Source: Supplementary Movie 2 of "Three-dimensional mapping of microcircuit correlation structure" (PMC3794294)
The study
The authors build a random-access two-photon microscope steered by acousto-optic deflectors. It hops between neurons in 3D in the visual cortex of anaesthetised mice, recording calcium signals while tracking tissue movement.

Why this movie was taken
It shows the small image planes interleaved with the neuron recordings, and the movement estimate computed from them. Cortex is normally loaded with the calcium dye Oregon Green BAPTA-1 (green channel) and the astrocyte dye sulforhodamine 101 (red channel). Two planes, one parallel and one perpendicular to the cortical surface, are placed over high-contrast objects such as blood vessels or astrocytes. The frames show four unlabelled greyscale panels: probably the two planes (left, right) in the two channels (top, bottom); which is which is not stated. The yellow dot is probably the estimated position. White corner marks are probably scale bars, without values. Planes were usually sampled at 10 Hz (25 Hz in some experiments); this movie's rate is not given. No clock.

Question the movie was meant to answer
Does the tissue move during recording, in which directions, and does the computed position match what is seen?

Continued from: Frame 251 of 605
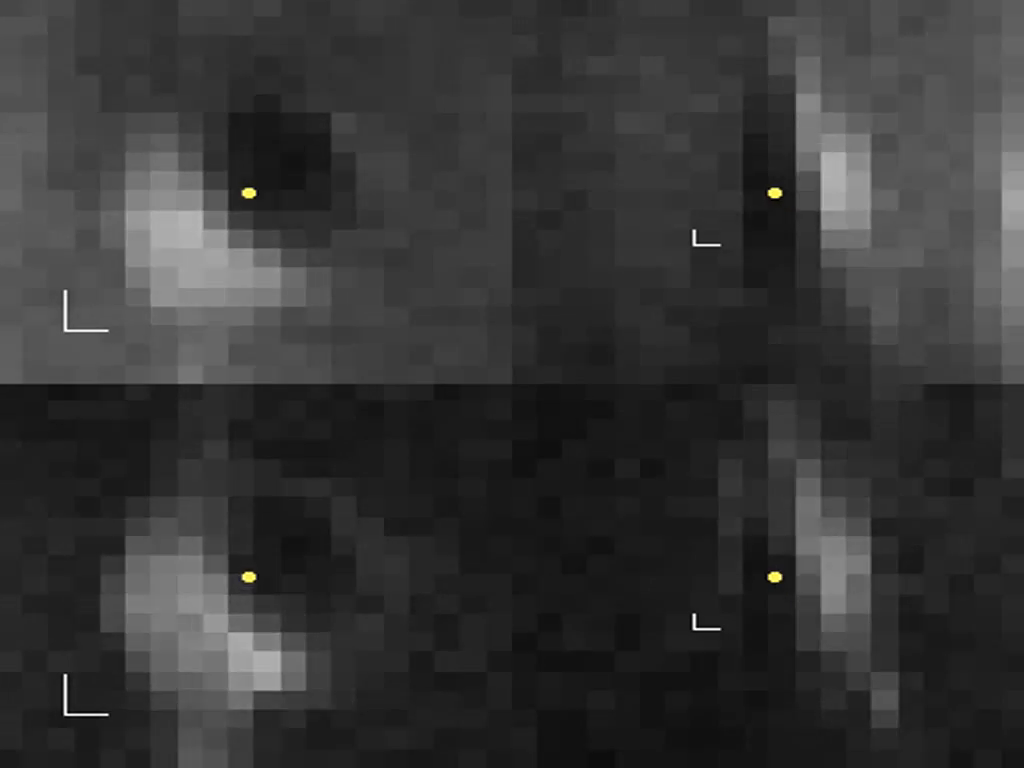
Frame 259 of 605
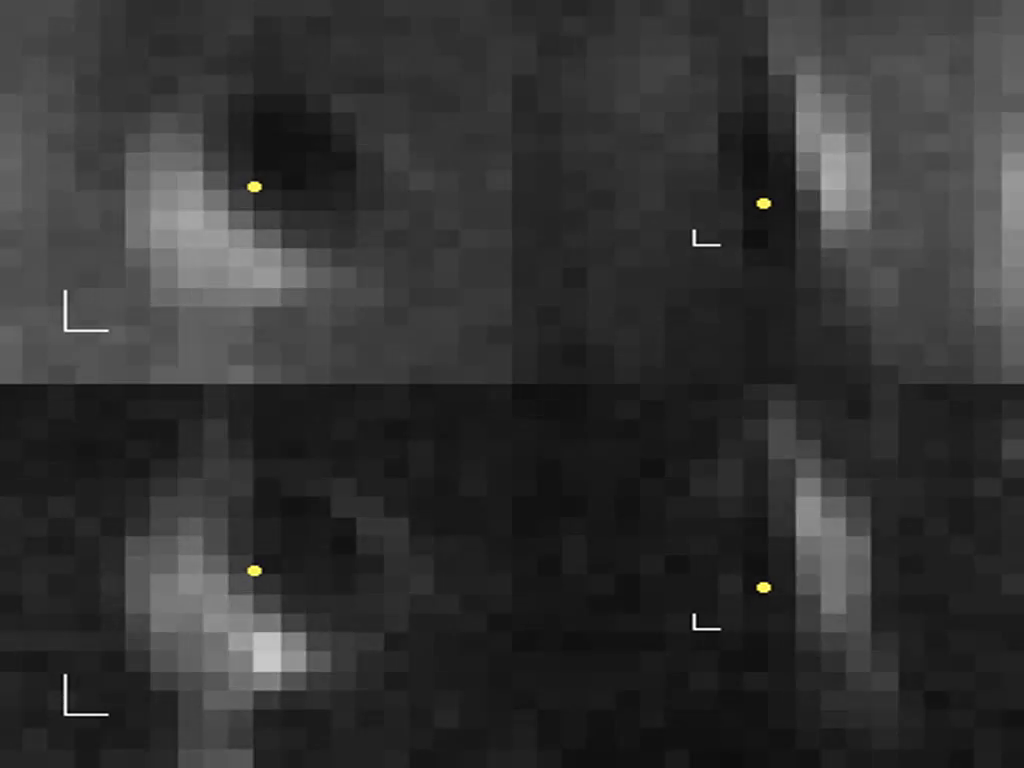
The cortex repeats the depth jump of its first recoil. In a single sampled step the presumed astrocyte in the right plane jumps upward along the vessel by about a fifteenth of its visible length, in both channels, while in the left plane cell and lumen kick briefly toward the astrocyte's side. Two frames later they swing back and complete the sideways recoil, leaving the astrocyte's outer edge closer to the vessel than before.

The left plane shows the accompanying change of slice. The astrocyte's end spot brightens in the probable sulforhodamine channel, its body dims in the upper channel, and the faint rim beyond the vessel, possibly endfeet, becomes clearer. A deeper or shallower cut through the same cell explains this better than calcium. Near and far sides of the lumen move together, favouring bulk displacement over dilation.

The estimate follows the kick and recoil across the vessel. Along it, the estimate drops as the tissue rises, as before: the timing and size of the jump are captured, but its plotted direction is opposite. Two recoils with the same order of events, sideways return first, then kick and depth jump, point to one recurring mechanical event.

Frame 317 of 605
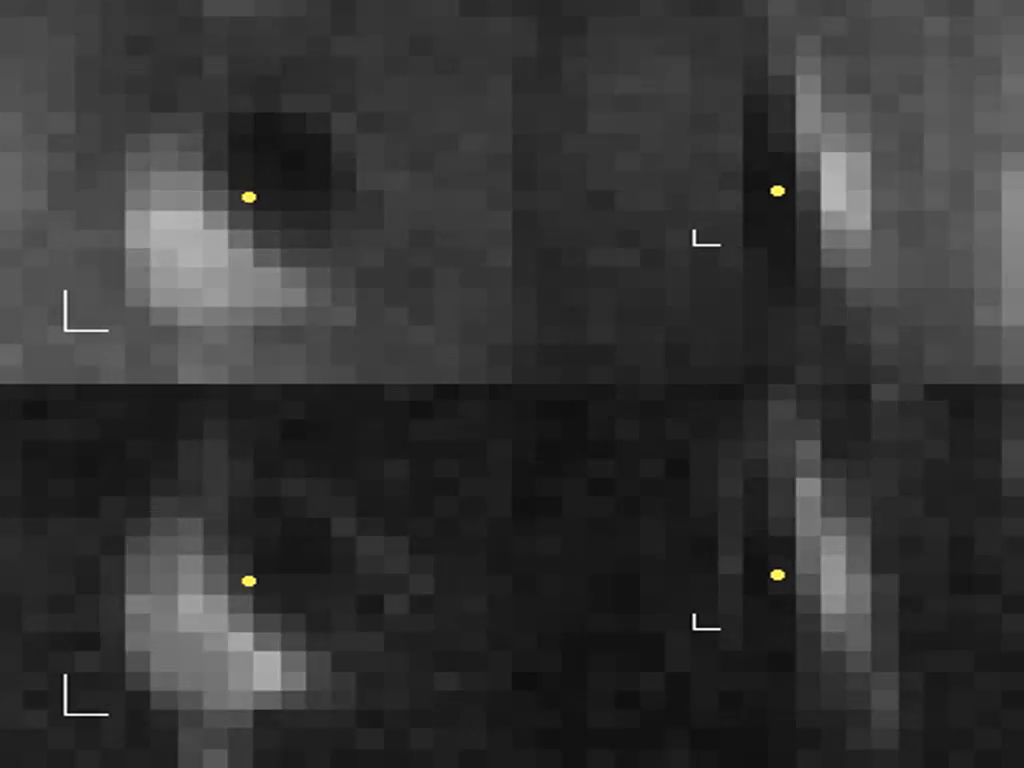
The cortex relaxes in depth while mostly holding its position across the vessel. In the right plane, the presumed astrocyte sinks steadily along the vessel, losing half of its jump in about 18 frames and settling a little below its level before the jump. In the left plane the end spot dims and the original slice returns, with only small sideways swings. This is the same slow relaxation that followed the first recoil.

From about frame 301 the tissue starts outward again, over some sixteen frames. In the left plane, the end spot and lumen finish lower by about a fifth of the lumen's height; in the right plane, the lumen's far margin moves toward the astrocyte's side. The lumen's upper and lower margins descend together, favouring bulk displacement over dilation.

The estimate follows the sideways motion. Along the vessel it climbs as the cell descends, as after the first recoil, so the two are related but opposite on this axis. A reversed plotting direction is the simplest explanation; an error of sign in the estimate would look the same.

Around frame 279 the neuropil brightens briefly by about 9% in both planes, in the probable Oregon Green channel.

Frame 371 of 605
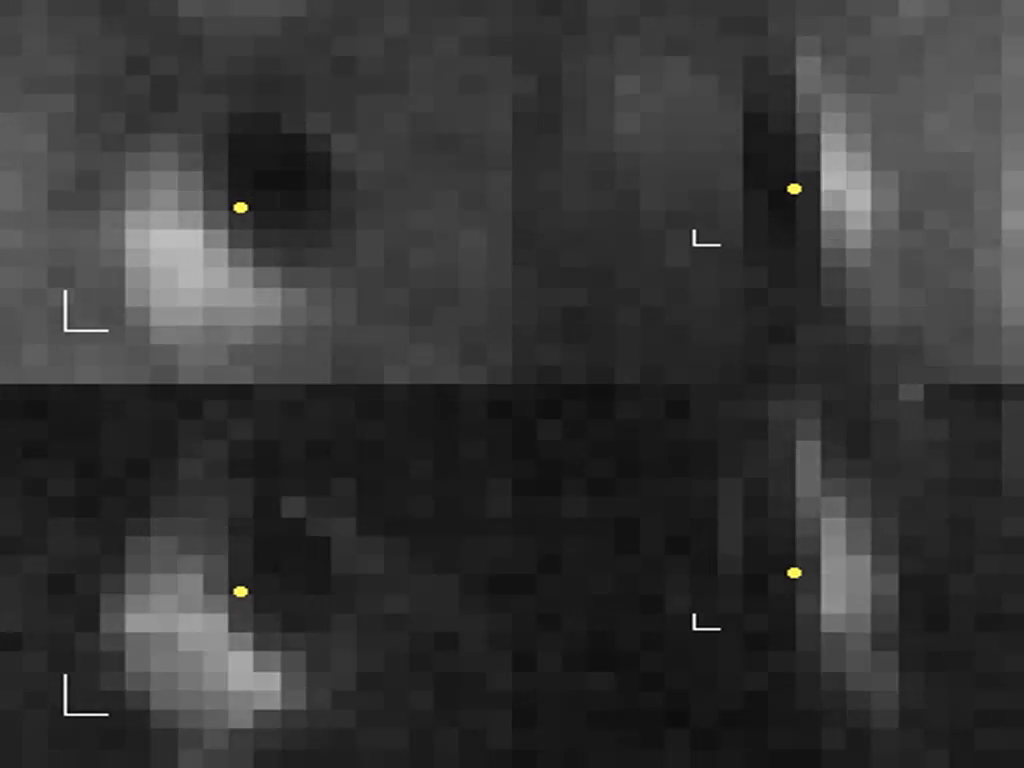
The cortex swings back and forth while working its way outward. It first partly recoils, moves out to one large excursion around frames 341–349, returns part of the way, and goes out about as far again in the last frames. In the left plane, the presumed astrocyte's end spot finishes lower by about a seventh of the lumen's height and slightly toward the cell's side. In the right plane, the astrocyte's inner edge moves away from the vessel as the second bright structure passes largely out of view, so neighbouring tissue shares the shift and bulk displacement still fits better than dilation. The estimate follows these reversals, with almost no movement along the vessel in either tissue or estimate. Swings of a few tens of frames ride on the slower outward drift; their cause is not reported here.

At frame 371 the rounded patch across the vessel brightens by about 15% in the probable Oregon Green channel, without a rise in the other. It has flashed like this before (109, 239) at different tissue positions, so a neuron with brief calcium rises is more likely than a different slice. Separately, the surrounding neuropil brightens by about 10% in both planes near frame 329.

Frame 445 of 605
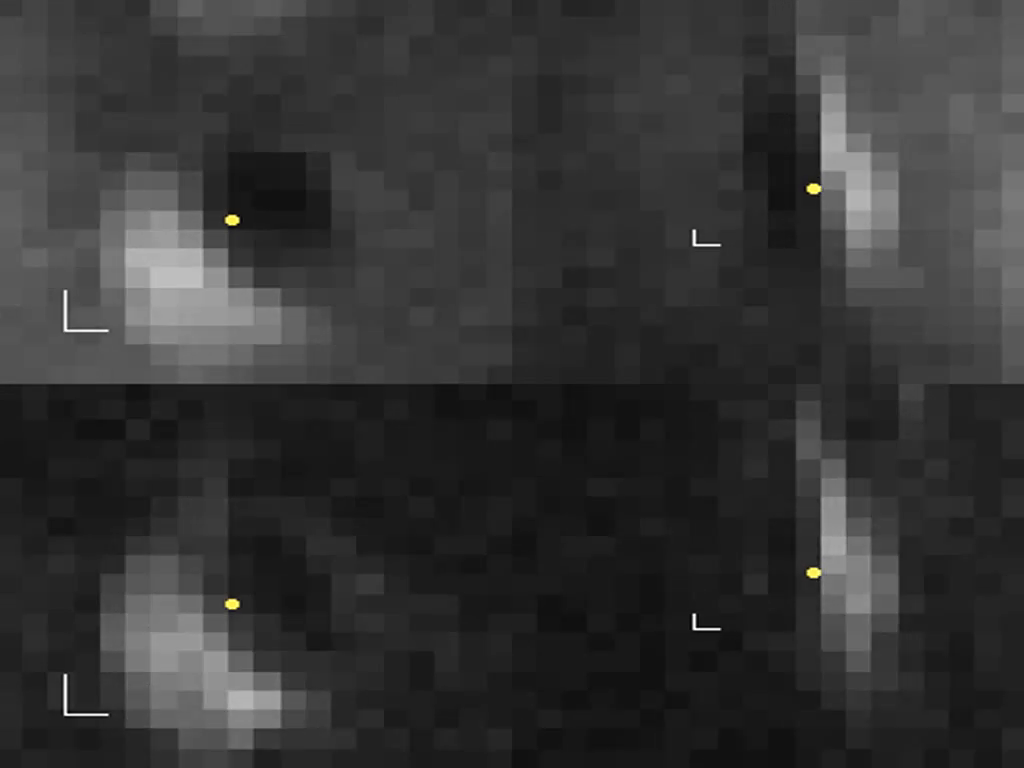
The cortex recoils partly, swings out beyond its earlier position by about frame 405, gives some of that back, then creeps outward and steps further at the end. In the right plane, the presumed astrocyte's inner edge and the lumen's near edge finish further toward the astrocyte's side. In the left plane, the lumen's upper margin and the cell's bright end spot move down by about a fifth of the lumen's height. A separate bright structure above the vessel is barely visible during the recoil and enters further as the tissue moves down, so bulk displacement fits better than dilation. This structure appears only in the probable Oregon Green channel and could be a neuron, but its brightness here follows the displacement closely, so it says nothing about calcium.

The estimate follows the recoil, swing and final step in both planes, with almost no motion along the vessel. The tissue is again building up a large outward offset, as it did before the last abrupt recoil.

The rounded patch across the vessel fades within about four frames, before the tissue has moved far. That quick fall, in one channel only, favours the end of a brief calcium rise over sideways motion.

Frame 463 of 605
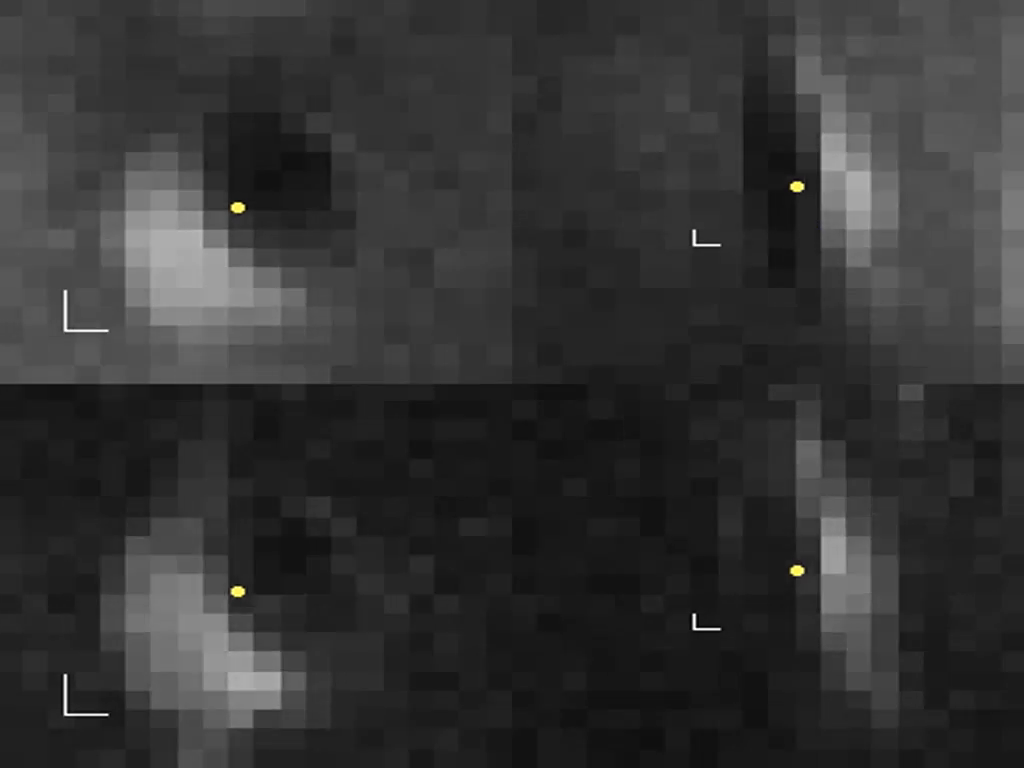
The cortex begins a third abrupt recoil. It first makes a small recoil, pauses and slips back to its outward position, then steps back fast within the last three frames. In the left plane, the presumed astrocyte's end spot and the lumen's upper margin finish higher by about a seventh of the lumen's height or more. The process trailing below the cell reappears, while the possible neuron above the vessel leaves the view. In the right plane, the astrocyte's upper part slides toward the lumen. Neighbouring tissue shares the shift, favouring bulk displacement. The possible neuron's disappearance is therefore better explained by motion than by a calcium fall, exactly the confusion that would affect a fixed recording point.

The estimate follows both recoils and the return, with almost no motion along the vessel so far. This recoil starts about 215 frames after the second, which itself came about 190 frames after the first. Slow outward drift ended by fast release is thus a loosely repeating cycle, too slow for single ordinary breaths at the study's usual sampling rates.

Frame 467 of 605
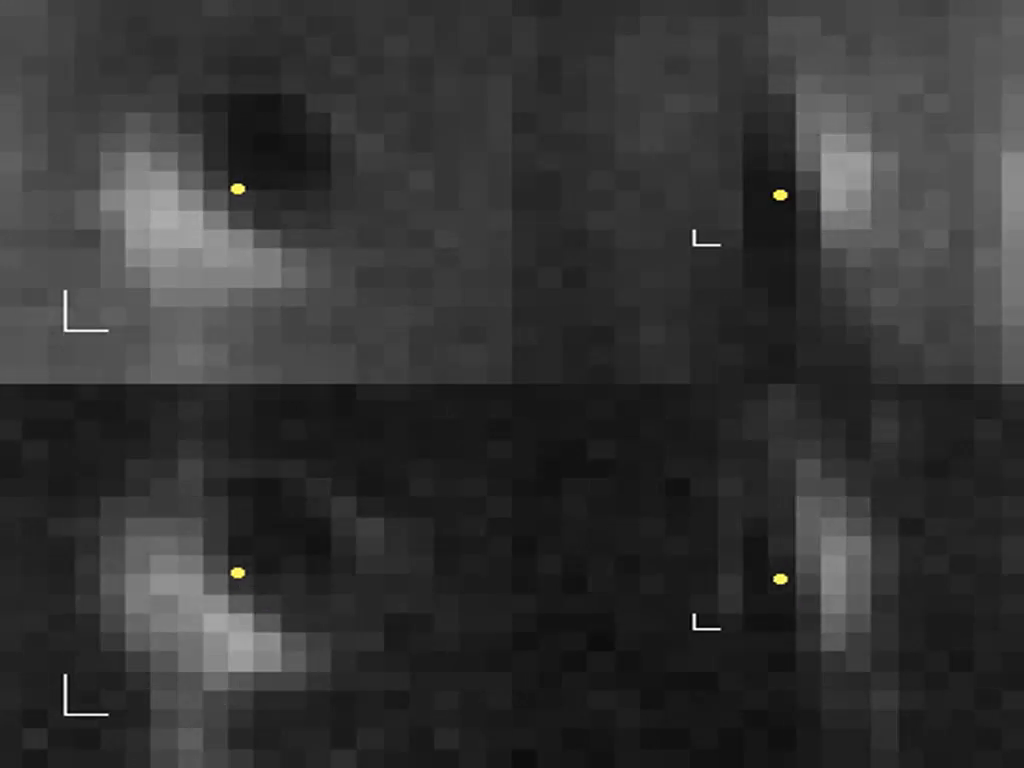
The cortex continues the third recoil and changes the slice of tissue in view. In the right plane, most of the sideways return comes first; in the left plane, the vessel lumen and the presumed astrocyte keep rising, by about a third of the lumen's height in all. In the last sample they also kick toward the astrocyte's side by nearly a tenth of the lumen's width, as in the two earlier recoils. The cell's crescent thins in both channels as its trailing process brightens and a rim beyond the vessel, possibly endfeet, appears. A new slice through the same cell fits better than a calcium fall.

In the right plane, the lumen's near edge retreats while its far edge barely moves, mimicking constriction, but the lumen does not narrow on the left.

Along the vessel, the astrocyte has just begun to rise, which shortens its lower tail, while the estimate descends: the same opposition of directions as before. The left plane already shows the new slice although the right one has barely moved in depth, perhaps because the two planes are sampled one after the other during a very fast movement.

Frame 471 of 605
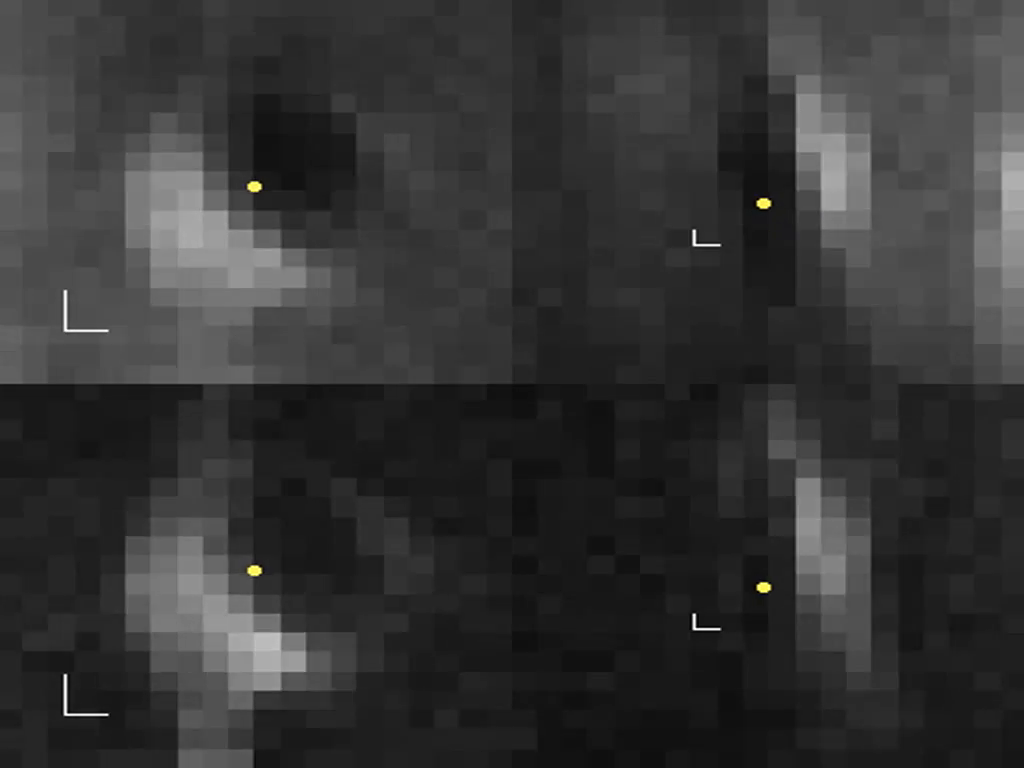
The cortex makes its depth jump for the third time, and the sideways recoil nearly stops. In the right plane, the presumed astrocyte jumps upward along the vessel in both channels, by about a fifteenth of its visible length, as in the two earlier recoils. In the left plane, the brief kick toward the astrocyte's side reverses, and cell and lumen swing together away from that side by about a sixth of the lumen's width, with little vertical change. In the right plane, the astrocyte and second bright structure also slide toward the lumen. Shared motion of cell, vessel and neighbouring tissue again favours bulk displacement.

The end spot and trailing process brighten in the probable sulforhodamine channel, suggesting a new slice and not calcium. The estimate follows the sideways swing but descends along the vessel as the tissue rises, so the jump is detected with its plotted direction reversed.

Three recoils with the same kick and a depth jump of the same size argue for one repeated mechanical event, such as a twitch or an unusually large breath. In anaesthetised young mice, sighs are larger, rarer breaths followed by a pause (PMC3824105), but nothing here records breathing.

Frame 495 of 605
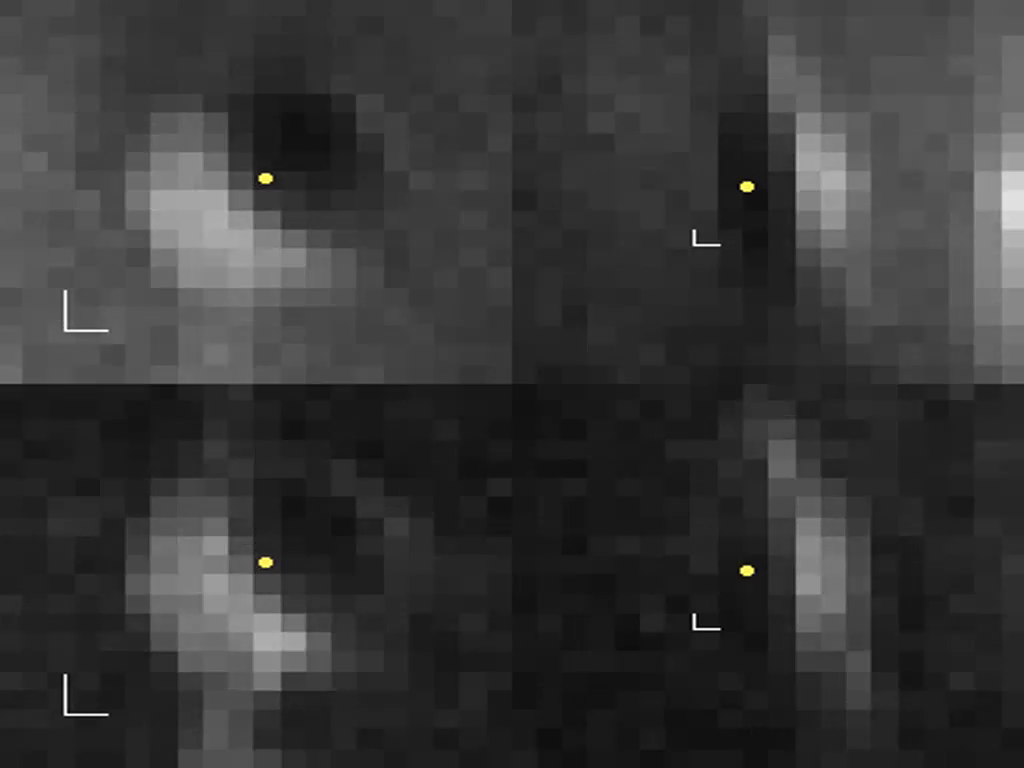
The cortex relaxes in depth for the third time while mostly holding its recoiled position, then takes another quick recoil step in the last few frames. In the right plane, the presumed astrocyte sinks back along the vessel, losing half of its jump in about twenty frames, while the estimate climbs. Because sideways motion is then small, cell slant cannot explain this; the same opposition has followed every recoil, so a reversed plotting direction on this axis is likely.

In the final step, the left plane shows the astrocyte's inner edge and end spot moving closer to the vessel's side and higher, while the lumen rises. In the right plane, the astrocyte's upper part slides toward the lumen and the second bright structure comes further into view. Cell and vessel again move as a piece.

The second bright structure brightens abruptly at frame 489, by about a fifth, chiefly in the probable Oregon Green channel. The tissue moved only slightly at that moment, and motion accounts for only part of the rise, so a calcium rise in a neuron may have added to it.

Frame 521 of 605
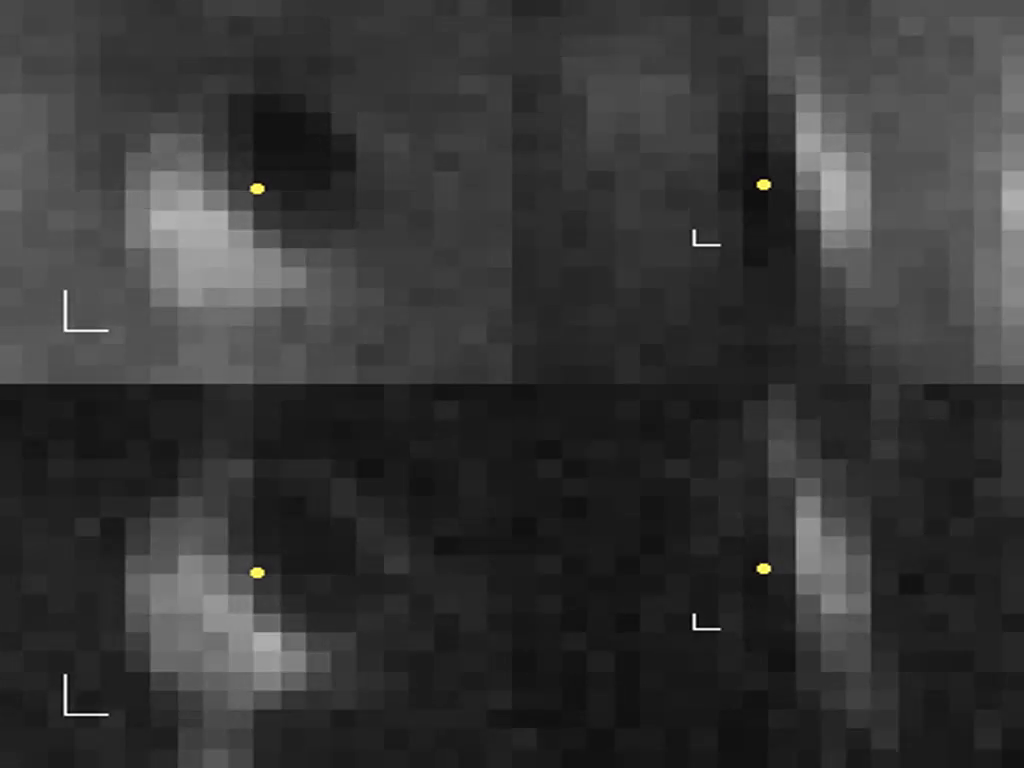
The cortex rests at its most recoiled position, swings out briefly around frame 507 and returns by 511, then moves outward again in the last few frames. In that step the left plane shows the presumed astrocyte and its bright end spot moving down by about an eighth of the lumen's height, and the faint rim across the vessel, possibly endfeet, descends with them. In the right plane, the lumen's far margin and the astrocyte's upper part shift sideways together. Both sides of the vessel move together, so bulk displacement again fits better than dilation.

The estimate follows the swing, return and step across the vessel. Along it, the tissue sinks slightly further as its depth relaxation ends, and the estimate drifts a little the other way.

The second bright structure fades and partly revives before the step, so a falling calcium signal, small movements and flicker all remain possible. The rounded patch across the vessel is clearer: it brightens by almost a fifth at frame 521, mainly in the probable Oregon Green channel. Similar flashes have occurred at other tissue positions, so it is probably a neuron with recurring brief calcium rises.

